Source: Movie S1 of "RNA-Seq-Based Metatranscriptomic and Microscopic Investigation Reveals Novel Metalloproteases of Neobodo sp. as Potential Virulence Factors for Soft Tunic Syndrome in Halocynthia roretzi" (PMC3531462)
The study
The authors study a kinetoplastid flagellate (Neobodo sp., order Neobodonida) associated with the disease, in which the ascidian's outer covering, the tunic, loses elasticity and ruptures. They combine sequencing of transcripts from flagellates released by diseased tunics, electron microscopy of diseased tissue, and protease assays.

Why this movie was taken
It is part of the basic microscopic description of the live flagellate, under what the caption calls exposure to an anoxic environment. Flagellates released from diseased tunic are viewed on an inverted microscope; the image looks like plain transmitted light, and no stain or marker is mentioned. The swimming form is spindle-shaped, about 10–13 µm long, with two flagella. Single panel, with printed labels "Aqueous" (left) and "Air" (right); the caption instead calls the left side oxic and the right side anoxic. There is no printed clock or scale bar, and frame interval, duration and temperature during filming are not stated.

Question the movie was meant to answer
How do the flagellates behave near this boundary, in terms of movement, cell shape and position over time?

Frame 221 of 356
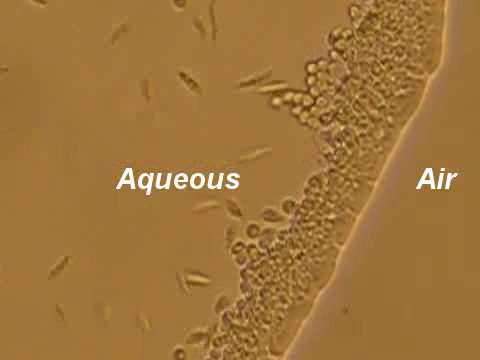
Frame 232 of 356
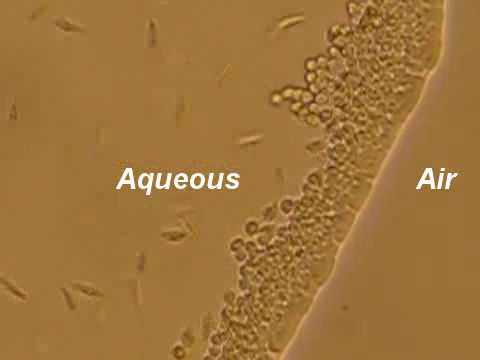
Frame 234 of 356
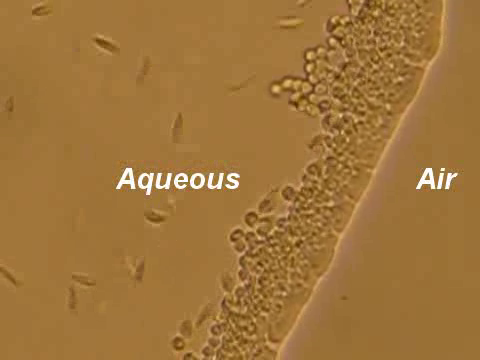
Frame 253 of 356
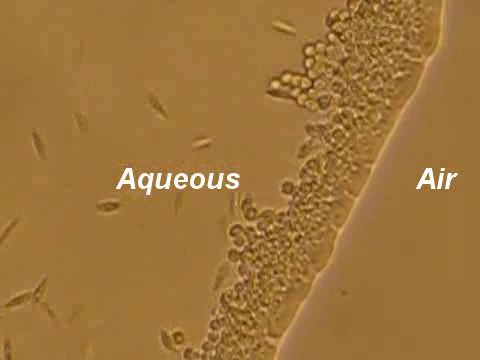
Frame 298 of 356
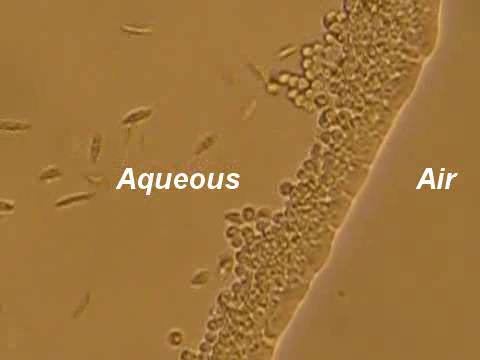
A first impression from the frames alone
The bay gains compact cells after pointed cells gather there: best local candidate for recruitment with rounding. Seen: pointed cells project into the bay around 234-244. Several plump outlines crowd it at 253-254, a granular blob appears at 264, and a broad pale crescent wider than a sphere hugs two round cells at 274. Compact round cells occupy the same edge at 285-298, and the concavity looks shallower than in frames 1-142. Inference: swimmers may stop, spread or flatten, then round up, so the band could grow by local addition even without long-range attraction. The notes describe changing outlines here but do not treat them as one ordered sequence. Cells could instead have tilted, or departing cells could have exposed spheres behind. A pointed cell is back by 356, so the process is not one-way for every cell.

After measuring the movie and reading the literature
Restless cells visit the notch without filling it
Flagellates come and go over one notch in the cell band and change outline, but two of the round cells checked there were present all along and the notch is not clearly filled, though the gain of a single cell cannot be ruled out.

The proposal was that swimmers gather in a notch of the packed band, flatten, round up and enlarge it. The decisive test, following every cell, could not be completed: outlines overlap at 253-266. What follows concerns one notch in one movie, aligned to the packed cells.

The described shapes are there: pointed cells at 230-250, crowded outlines at 252-262, a crescent at about 272-279, compact bodies at 285-298. Of four round sites on that edge, two were already present in frames 100-130 and stay matched through the event, at correlations of at least 0.79 and 0.93. The other two changed. One is brief. The other, just below the projecting row, receives the crescent at about 286-300 and remains recognisable to about 340-346. It keeps changing, a dark body had also stood there at 187-200, and a pointed outline lies there at 353-356. This may be one cell passing from spread to compact and back; its identity is my inference.

Band area in the notch climbs from 2020 pixels (187-200) to 2533 (243-256), then falls to 2069 (285-298) and 2058 (299-326). Six rises were counted after frame 60 and five fell back; the sixth runs almost to the end of the clip. Some rises include swimmers brushing the band.

Several results count against a flat statement of no gain. A pasted sphere adds a median of 84-174 pixels, but from 13 to 303 in single cases, so one cell can be missed. On median images, which suppress swimmers, the notch at 285-298 is 85 and 142 pixels above 145-158 and 187-200, although equal to 215-226. One neighbouring stretch of edge shrank meanwhile (all). A gain of one cell is therefore open; filling of the notch is not shown.

The simplest reading is restless flagellates moving over fixed neighbours. That outlines change is seen. Whether by crawling, bending, tilting or squeezing is untested, as is any role of oxygen. No wall or lasting arrest was seen in a notch cell, but the resolution and unknown time scale make this a weak test of encystment, and it says nothing about the rest of the band.

The paper already says that flagellates migrate around cysts, change shape and form new cysts in this movie, and Figure 2B marks such cells. The addition is a small caution: visits here mostly reverse and recruitment is not demonstrated. Attachment followed by rounding is known in a trypanosomatid.

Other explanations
1. One swimmer flattened into the crescent and became compact at A. About 0.15 as a true shape change in one cell; about 0.15 that the bay gained one cell for the rest of the clip. For: continuous sequence at 272-290, n = 1; better match after 285; area tests can miss one cell. Against: A keeps changing, a body stood at A at 187-200, and a pointed outline lies there at 353-356. 
2. Departing cells exposed spheres behind them. Holds for 2 of 4 sites (S1, S2); does not explain A or L. Probability about 0.85 as part of the account. 
3. Drift, focus or compression. About 0.05 for the main event; interior spheres stay matched, but fine texture such as the granular blob at 264 is not trustworthy. 
4. Encystment, as the paper claims. About 0.05 for any bay cell: 0 cells with a visible wall or lasting arrest, but resolution and unknown time scale make this a weak test.

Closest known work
PMC3531462 (opened) is nearest: same movie, same kind of claim (migration, shape change, new cysts). What is left as new is only a check of one bay: 2 of 4 round sites predate the event and 5 of 6 rises in area fall back. 
PMC11520290 (passages read): the kinetoplastid Crithidia fasciculata attaches, then rounds up as its flagellum shortens, filmed live with shortening continuing to about 2 h; one of an attached pair typically detaches. Same: contact, rounding, some leaving. Differs: another group, on plastic, flagellum resolved. 
PMC4253000 (passages read): qPCR of the soft-tunic parasite; passages returned for cyst, round and morphology describe no rounding. 
PMC4632471 (abstract opening only): field survey.

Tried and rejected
Not possible: full tracking of individuals, z-position, wall or oxygen tests. Lasting growth by area: not shown, but the test is weak for one cell (paste gain 13-303 px). New round bodies at S1 and S2: rejected. L: transient. Median-image masks and control edges were added as a check; they weaken the no-gain reading, because the bay is 85-142 px above two earlier windows at 285-298 while one neighbouring edge shrank. Frames 1-60 were not used for area or match conclusions because drift and compression are worst there, so the first reader's comparison with frames 1-142 is tested only from about 75. A lone sphere at (128,88) becomes steadier (lag-5 correlation 0.31 at 145-184, 0.97 at 330-356): settling or local displacement, not pursued. Literature searches found no closer live account.

